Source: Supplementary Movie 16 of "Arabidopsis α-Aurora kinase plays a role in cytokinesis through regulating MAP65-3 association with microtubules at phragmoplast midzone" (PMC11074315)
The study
The authors ask whether the plant kinase α-Aurora acts during cytokinesis in Arabidopsis thaliana roots, and how it relates to MAP65-3, a protein that cross-links microtubules in the phragmoplast, the microtubule-based structure that builds the new cell plate between daughter cells.

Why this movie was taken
It follows a MAP65-3 variant alongside the cell plate in living root cells of 5-day-old aur1 aur2 seedlings, a double mutant with reduced α-Aurora function. In the variant, MAP65-3AA, serines 528 and 570 are replaced by alanine, so these two sites cannot be phosphorylated. A companion movie shows a phospho-mimicking variant (MAP65-3DD). Panels, left to right: MAP65-3AA-GFP (grey), FM4-64, a membrane dye that outlines cells and the cell plate (grey), and the merge (GFP green, FM4-64 red). Confocal time-lapse, one frame every 30 s, printed clock 00:00 to 21:30 (min:s). The scale bar is unlabelled in the movie; it is 5 µm in the matching figure.

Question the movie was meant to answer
Where is MAP65-3AA relative to the cell plate over time in aur1 aur2 cells?

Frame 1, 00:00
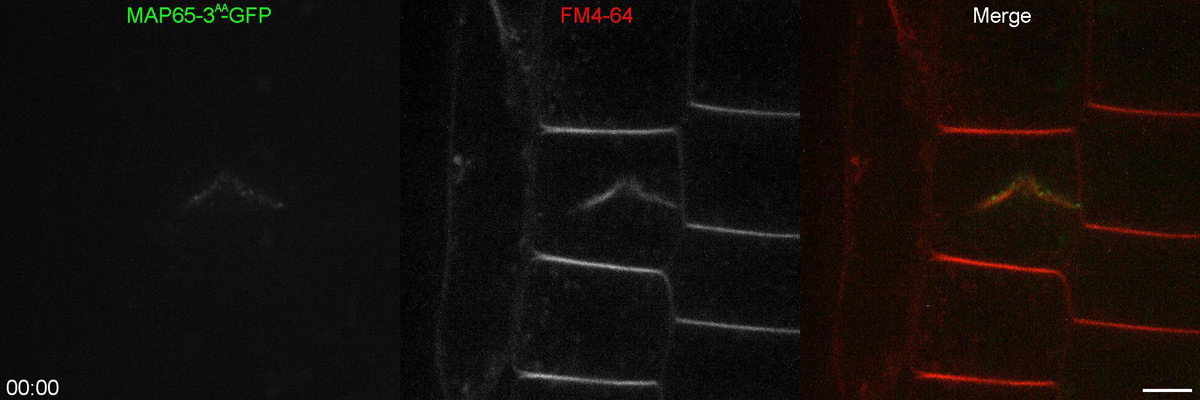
This root cell is in late cytokinesis, building a cell plate that will become the wall between its two daughters. In plant cells generally, two opposed microtubule arrays of the phragmoplast guide Golgi-derived vesicles to the midzone, where they fuse into the plate. MAP65-3 cross-links antiparallel microtubules there. As the plate matures, microtubules are normally lost from its centre and form anew at its rim, so the phragmoplast and MAP65-3 become a ring that moves outward to the parental wall. α-Aurora may promote this turnover by phosphorylating MAP65-3 and loosening its grip on microtubules. Here the kinase is reduced and the variant cannot be phosphorylated at S528 and S570, so the test is whether MAP65-3AA leaves the older plate.

FM4-64 marks a plate that already spans most of the cell, reaching or nearly reaching one side wall but ending about 5 µm short of the other. It is bent into a peak, unlike the straight finished cross-walls nearby, so it is probably still pliable or misguided. MAP65-3AA is weak and punctate along the whole plate, at much the same level on both arms and around the peak, with no enrichment at either end. It is therefore not confined to the edges, which fits delayed clearance, though one frame cannot show persistence.

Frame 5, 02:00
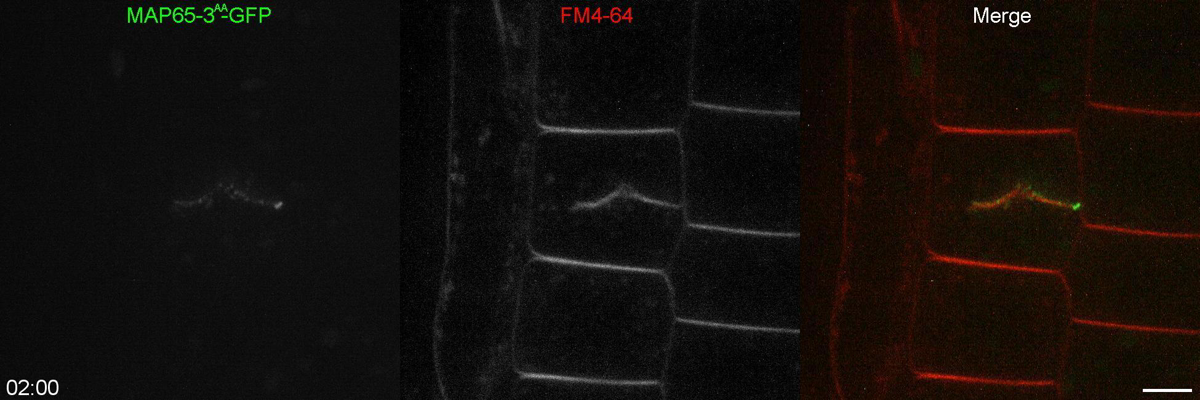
The cell is extending its plate unevenly: one edge has all but met the side wall, while the opposite free edge advances roughly 1 µm and still has about 4 µm to cross. Arabidopsis root plates normally attach on one side first, leaving a discontinuous phragmoplast to build the rest (PMC10355833), so this asymmetry need not be a defect. MAP65-3AA extends with the free edge, which suggests that antiparallel microtubule overlaps are still forming there and focusing vesicle delivery. The free arm also swings from sloping to nearly level, probably because the phragmoplast is steering the edge toward its attachment site. The peak keeps its height above the wall-side arm, so the plate as a whole is not flattening yet.

At the wall-side edge, a MAP65-3AA spot becomes more than twice as bright by 02:00, probably as cross-linkers concentrate where plate and wall meet, though a shift in focus could contribute. MAP65-3AA also stays punctate across the peak and both arms, so slow clearance gains modest support, but two minutes is too short to settle it.

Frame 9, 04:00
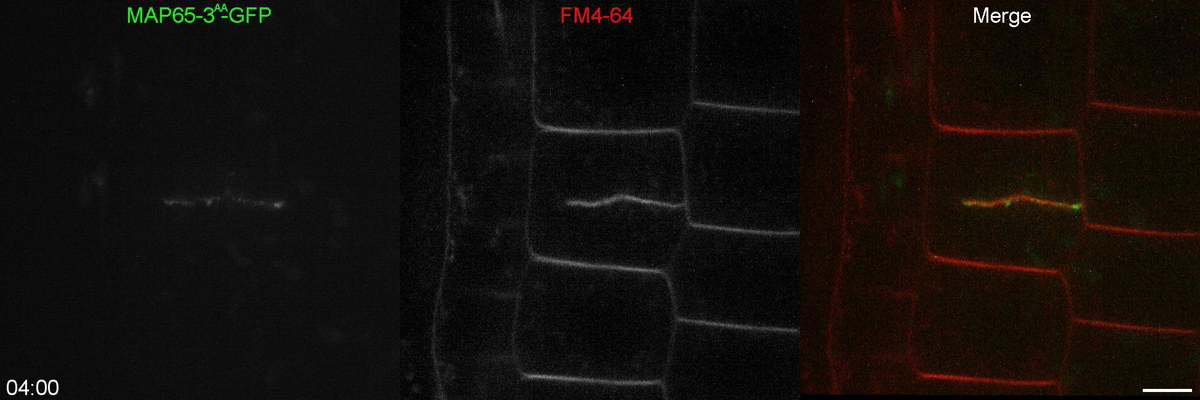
The cell slows the growth of its plate: the free edge gains about 0.7 µm, essentially all by 02:30, then holds its position, with nearly 4 µm still to cross. The peak appears to sink to about half its height, and its ragged FM4-64 outline becomes a smoother, single line. Over the same frames the far side wall changes from a broad band to a thin line and faint cytoplasmic MAP65-3AA signal appears in a neighbouring cell file, so the optical section is drifting. The lower, smoother outline is therefore probably a different cut through a plate bent in three dimensions. Membranes consolidating from a wrinkled network into a flatter sheet would look similar, but cannot be claimed from these frames.

MAP65-3AA stays on much of the plate. Puncta around the peak thin out, a patch persists partway along the free arm, and the arm's outer part becomes more evenly labelled. The wall-side spot weakens slightly after 02:30 but remains. With the section changing, these shifts are weak evidence of remodelling; what holds is that older plate still carries the variant, so delayed clearance remains plausible.

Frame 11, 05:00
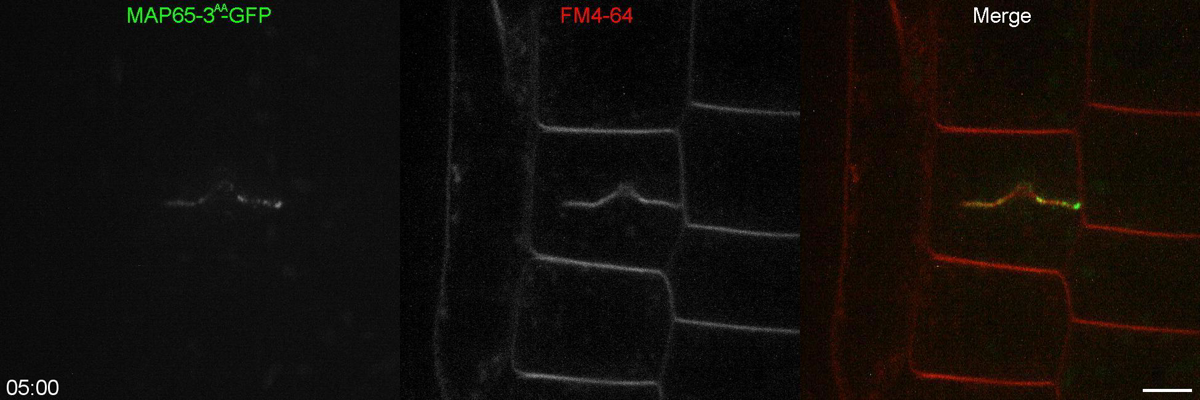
The cell holds its plate's width nearly constant, with the free edge gaining little and still about 3.5 µm from the side wall. The plate's centre, however, again appears as a tall, ragged peak, nearly twice its 04:00 height, almost entirely between 04:30 and 05:00. Neighbouring side walls and the faint cytoplasmic signals change in the same step and again look as they did at the start, so the optical section has probably moved back to its earlier level through a sheet that is bent in three dimensions. That supports a section change as the cause of the low, smooth outline around 04:00. True rebuckling of a pliable plate is possible but less likely.

In this view, MAP65-3AA forms bright puncta along the wall-side arm and at its contact, with a more even line along the free arm and weaker, scattered signal around the peak. The variant therefore stays behind both edges while the centre carries less, which suggests slow or partial clearance, although the apparent brightening cannot be read as new recruitment. Whether the microtubules it cross-linked also remain cannot be read from this movie, which has no tubulin marker.

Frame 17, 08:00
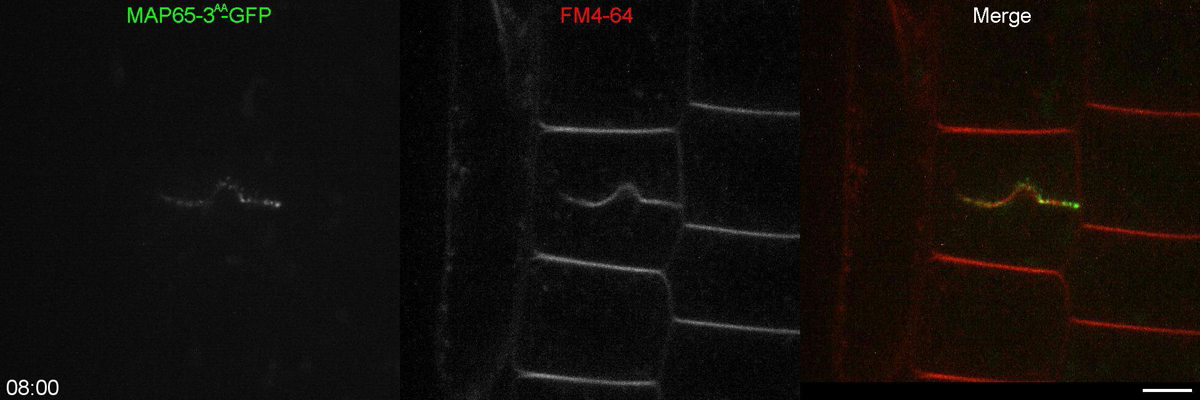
The cell's plate has almost stalled: its free edge gains only about half a micrometre in three minutes and remains roughly 3 µm short of the side wall. The outer end of the free arm does change direction, curling gradually toward the same daughter as the peak from about 06:30. The phragmoplast is probably still steering a pliable edge, though a small change of section could contribute. The peak persists in every frame while the neighbouring cross-walls hold still, so the bend is a lasting feature of this part of the plate.

MAP65-3AA stays brightest along the wall-side arm and its contact, while the free arm's line keeps its overall strength but becomes more broken. At the peak, hazy signal resolves into puncta along the convex side, so the central depletion I inferred at 05:00 was overstated. The variant therefore remains bound over older plate, strengthening the case for delayed clearance, although re-binding or a focus shift could also produce these puncta. Around 07:00–07:30 a few puncta also lie just off the wall-side arm, on the peak's side, and they fade by 08:00.

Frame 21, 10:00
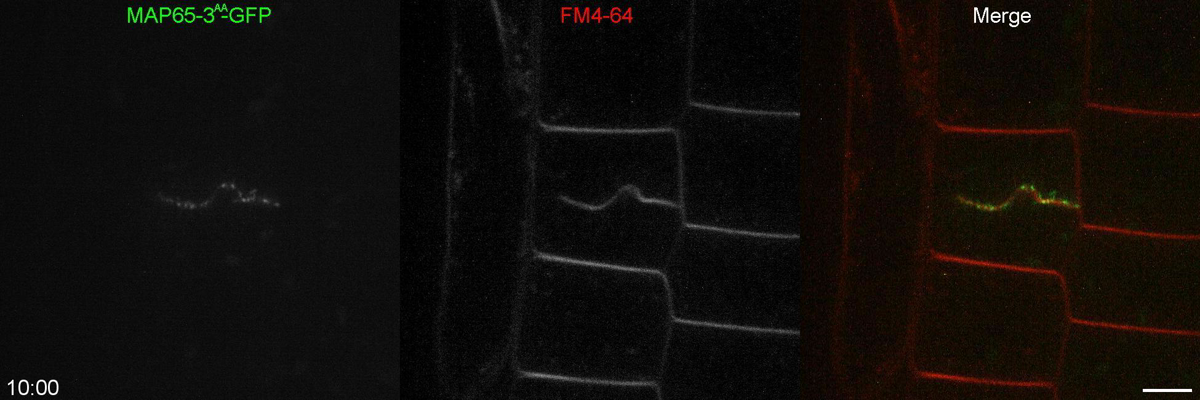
The cell has almost stopped widening its plate in this section: the free edge gains a few tenths of a micrometre in two minutes and stays about 3 µm from the side wall, while the peak keeps its place. The phragmoplast may be short of vesicles or tubulin for its rim, but a plate already attached above or below this plane would look similar, and nothing here reports either supply.

MAP65-3AA, meanwhile, redistributes over existing plate. The spot at the wall-side contact loses more than half its peak brightness between 08:30 and 10:00, the first clear local loss in this cell, and it falls where the plate met the wall first. Signal on the free arm rises by about a third over the same two minutes, and its trough becomes more beaded, while puncta sharpen along the peak's convex side. The free edge is not selectively enriched, so the variant still does not form the expected edge-only pattern, which strengthens the case for delayed clearance. From 09:30, puncta also appear up to about 1 µm off the wall-side arm, on the peak's side. They may mark stray microtubule bundles or a tilted fold of plate; side walls sharpen together with them, so a focus shift could contribute.

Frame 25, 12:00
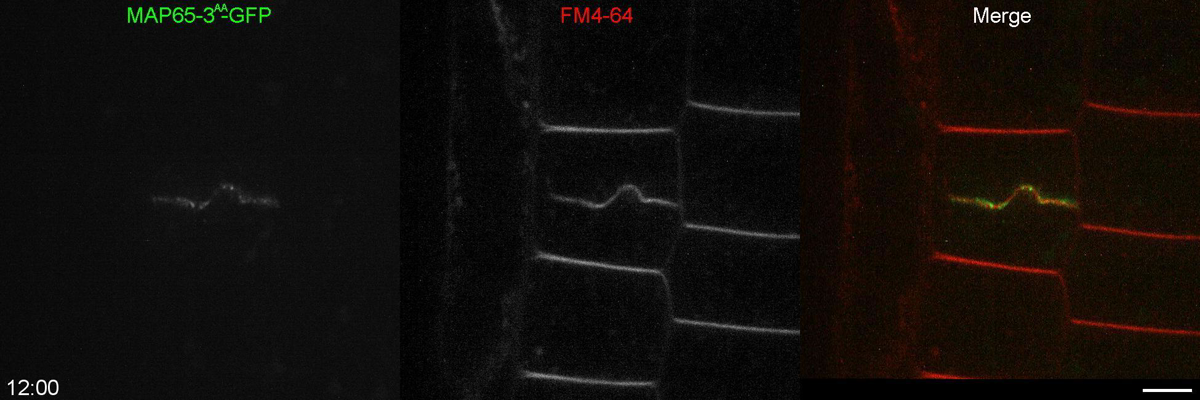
The cell is extending its plate again. The free edge advances gradually by nearly 1 µm, leaving somewhat less than 2 µm to the side wall. The free arm also levels as its broad trough narrows toward the foot of the peak, probably because the phragmoplast is guiding the edge toward its attachment site. The side walls fade in these frames, so a changed section could exaggerate both effects.

MAP65-3AA follows the edge as a more continuous band, yet also stays along the wall-side arm, in the trough and at the peak's apex, while the slope between trough and apex is weaker. Microtubule overlaps therefore probably support growth at the rim, while the variant stays on older plate, consistent with slow, patchy clearance. Whether overlaps also remain there is less certain: in companion movies with a tubulin marker, MAP65-3AA in cells with normal α-Aurora, and wild-type MAP65-3 in aur1 aur2 cells, both stay on older plate after most of the tubulin there has gone. The puncta off the wall-side arm largely disappear by 11:00, so they were transient bundles or briefly in focus.

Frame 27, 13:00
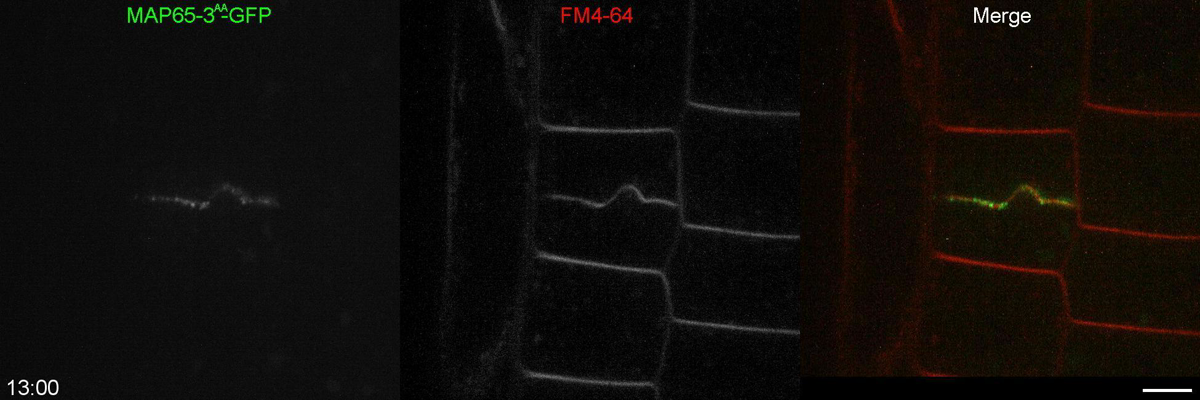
The phragmoplast is now probably bridging the last gap to the side wall. The FM4-64 edge gains only a few tenths of a micrometre and is still about 1.5 µm short, but from 12:30 faint MAP65-3AA extends past its clear end, almost to the wall by 13:00, where FM4-64 shows at most a trace. In phragmoplasts generally, new antiparallel microtubules form at the leading rim before vesicles fuse there, so this fits overlaps laid down where the next membrane will be added. The side walls sharpen at the same time, so a small focus shift could have brought this signal into view.

Behind the rim, the plate keeps its trough and peak. MAP65-3AA stays concentrated in bright puncta in the trough and weaker along the wall-side arm, while the apex puncta dim into a hazier line and the slope stays poorly labelled. The variant therefore can join the leading edge in aur1 aur2 cells; what it seems to lack is prompt removal from older plate, with local loss still occurring.

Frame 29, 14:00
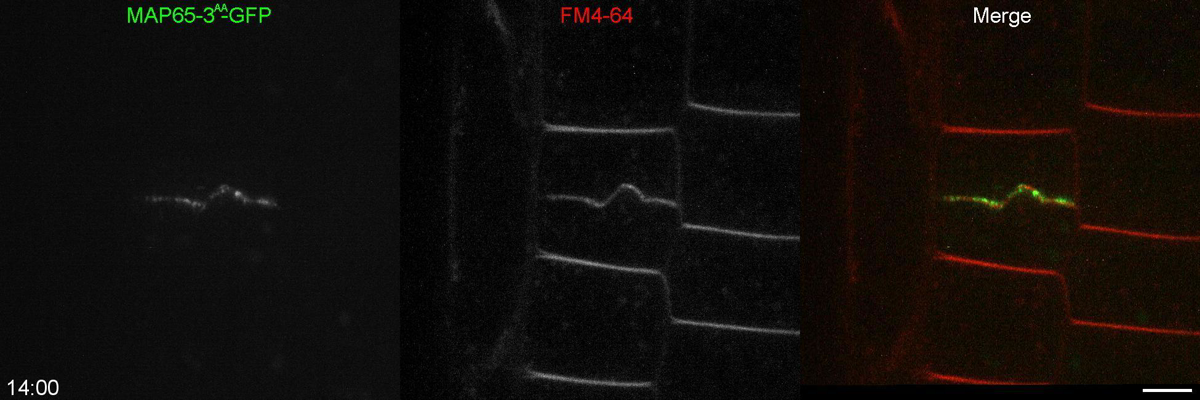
The plate's edge creeps forward by a few tenths of a micrometre, to about 1 µm from the side wall, while MAP65-3AA accumulates on membrane that is already built. The trough and peak keep their shape. MAP65-3AA gathers into discrete puncta on the peak's wall-side flank by 13:30, and the brightest, near the middle of the flank, nearly triples the peak's earlier maximum by 14:00. A patch on the wall-side arm also intensifies, and the trough keeps its bright puncta. The slope between trough and apex stays poorly labelled. The FM4-64 signal does not rise with the flank puncta, so this is not simply a brighter frame; re-binding or re-bundling, or a small change of section, could explain it. Either way, older plate still holds the variant 14 minutes in, which supports slow, patchy clearance rather than a fixed deposit.

Faint MAP65-3AA still lies beyond the clear end of the plate membrane at both 13:30 and 14:00, even as the side walls fade in the second frame. The bridging proposed at 13:00 is therefore sustained, and the membrane edge is slowly moving into the same gap.

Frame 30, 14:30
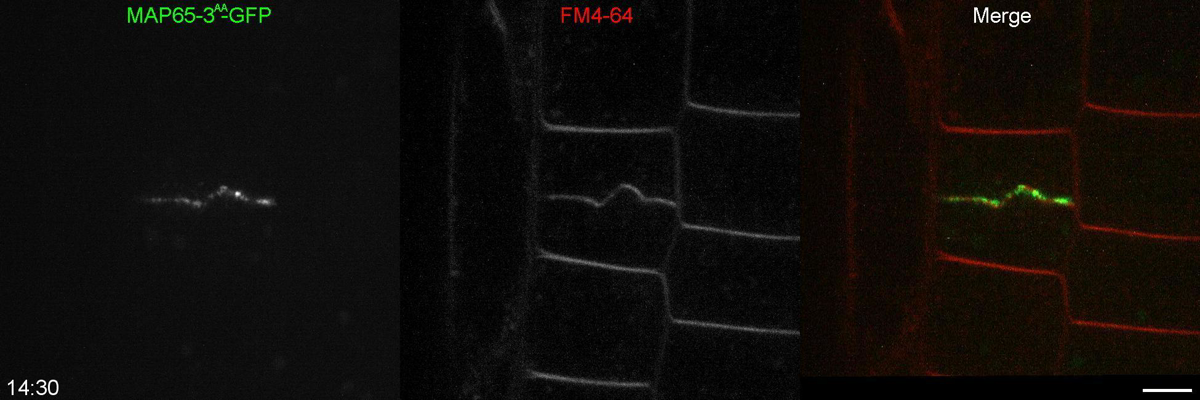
The cell holds its plate in place over these 30 seconds: the free edge is still about 1 µm from the side wall, and the trough and peak keep their shape. MAP65-3AA continues to concentrate on membrane already built. The patch on the wall-side arm becomes brighter and more compact, the apex regains signal, and the bright punctum on the peak's wall-side flank brightens by more than half without moving. That punctum has now kept its position for two frames, which suggests a local cluster of bound cross-linker rather than a passing particle. FM4-64 on the same stretch of plate does not brighten, so stronger illumination is not the cause, but the side wall beside that arm sharpens, so a small focus shift may contribute.

Faint MAP65-3AA also persists in the gap between the plate's free edge and the wall, at least as strong as at 14:00, which favours overlaps bridging toward the attachment site over a brief focus effect. Older plate still carries the strongest MAP65-3AA signal, consistent with delayed clearance.

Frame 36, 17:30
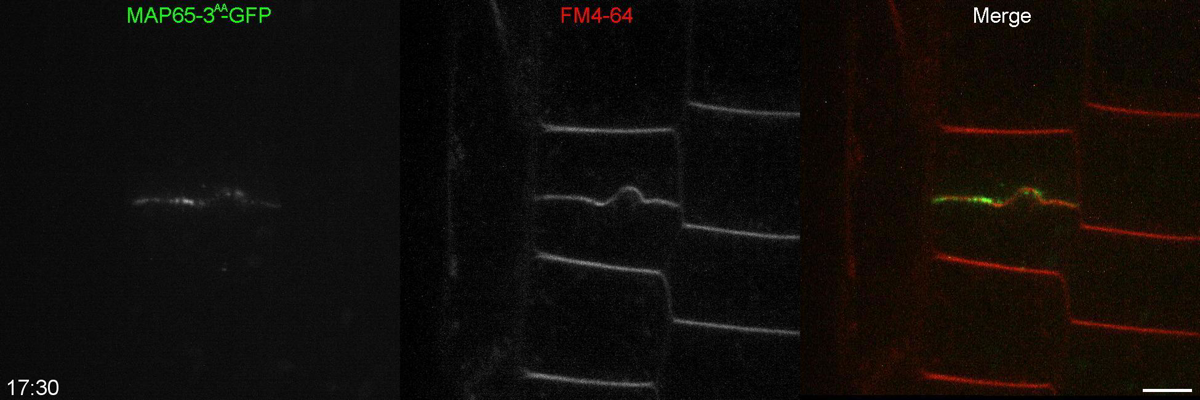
The cell is closing the last gap in its plate while MAP65-3AA shifts from the half that met the wall first to the half still being attached. The free FM4-64 edge gains about 1 µm and by 17:30 reaches or nearly reaches the side wall, though that wall is too faint to prove fusion. MAP65-3AA runs ahead of the clear membrane edge through this approach and becomes a more continuous line along the free arm, whose total signal rises by more than half, with a bright patch just outside the trough.

The wall-side arm loses about 60% of its signal and is largely cleared by 16:30–17:00, although its membrane stays sharp. The flank punctum stays bright until 16:00, halves by 16:30, then breaks into haze around the peak. Bleaching or focus alone would hardly dim one side while the other brightens. Loss first from the earlier-attached side is also the normal order: wild-type MAP65-3 follows it in a companion movie with normal α-Aurora. What differs is how far behind the rim the label lies, including the patch near the trough. MAP65-3AA can thus leave without phosphorylation at S528 and S570, but late and unevenly.

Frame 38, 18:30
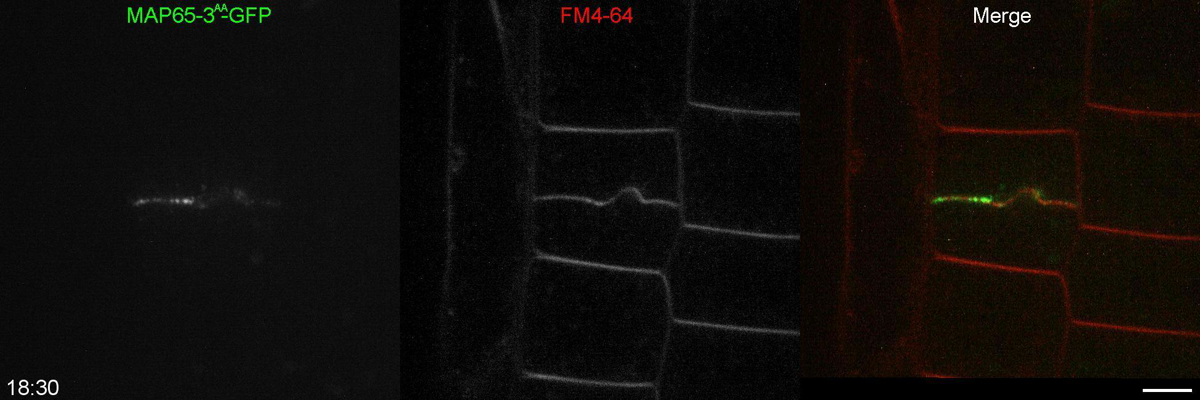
The cell's plate now appears to span from wall to wall, and MAP65-3AA keeps gathering on the side that attached last. The FM4-64 line at the formerly free edge runs into the side wall, which is clearer than at 17:30. That strengthens the case for contact, although this resolution cannot prove membrane fusion. The trough and peak keep their shape, so reaching both walls has not yet pulled the plate flat.

MAP65-3AA is already low along the early-attached arm and falls only slightly further, while the puncta on the peak's flank dissolve into haze by 18:30. The last-attached arm gains about 10% and stays labelled from its rim to the trough, where a compact row of bright puncta ends abruptly. Its brightest signal is therefore several micrometres behind the rim, on membrane built much earlier. In wild-type roots the MAP65-3 domain at the expanding edge is only about 2 µm wide (PMC10355833), so this broad label looks like delayed, local removal. It need not mean that microtubule overlaps survive along the whole stretch, as nothing here marks tubulin. Arrival at the wall has not triggered prompt loss within a minute.

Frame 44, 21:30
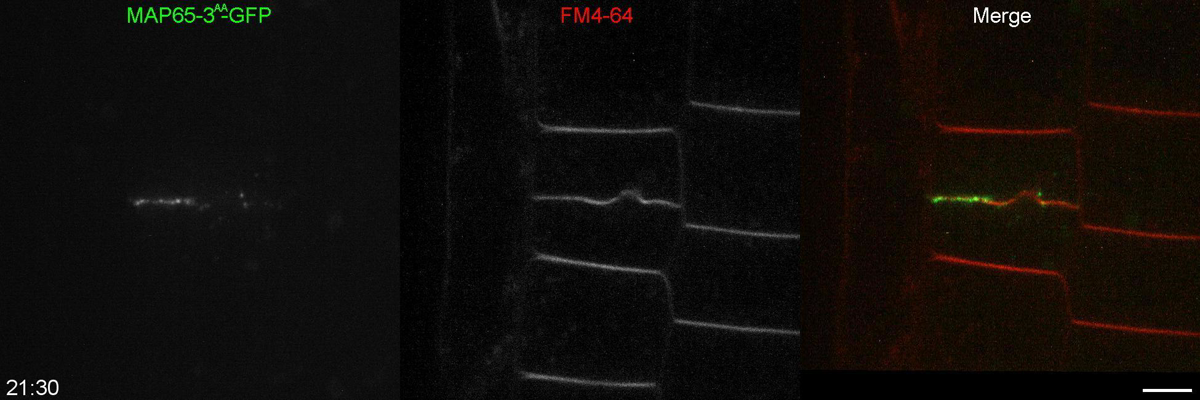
The cell keeps its wall-to-wall plate and does not clear MAP65-3AA from the arm that attached last. For three minutes the variant covers this arm from the side wall to the edge of the trough, and its inner boundary does not move outward. Within the arm, however, the balance shifts: the two-thirds nearest the wall gain roughly 30–50%, while the bright row beside the trough loses a little and evens out into a more continuous beaded line. MAP65-3AA is therefore still binding near the new attachment site while the older stretch turns over slowly.

The early-attached arm stays nearly empty, and the haze over the peak thins gradually. Small puncta on the peak's wall-side flank at 21:30 appear in one frame only, so they could be residual clusters or a focus change. The peak becomes slightly lower and blunter, suggesting that the plate is only slowly flattening.

Over the movie, MAP65-3AA therefore reaches the rim but lingers on older plate, then leaves unevenly. This fits phosphorylation promoting timely release. In a companion movie, however, wild-type MAP65-3 also lingers on the plate in aur1 aur2 cells, so reduced α-Aurora function alone could produce much of this pattern.

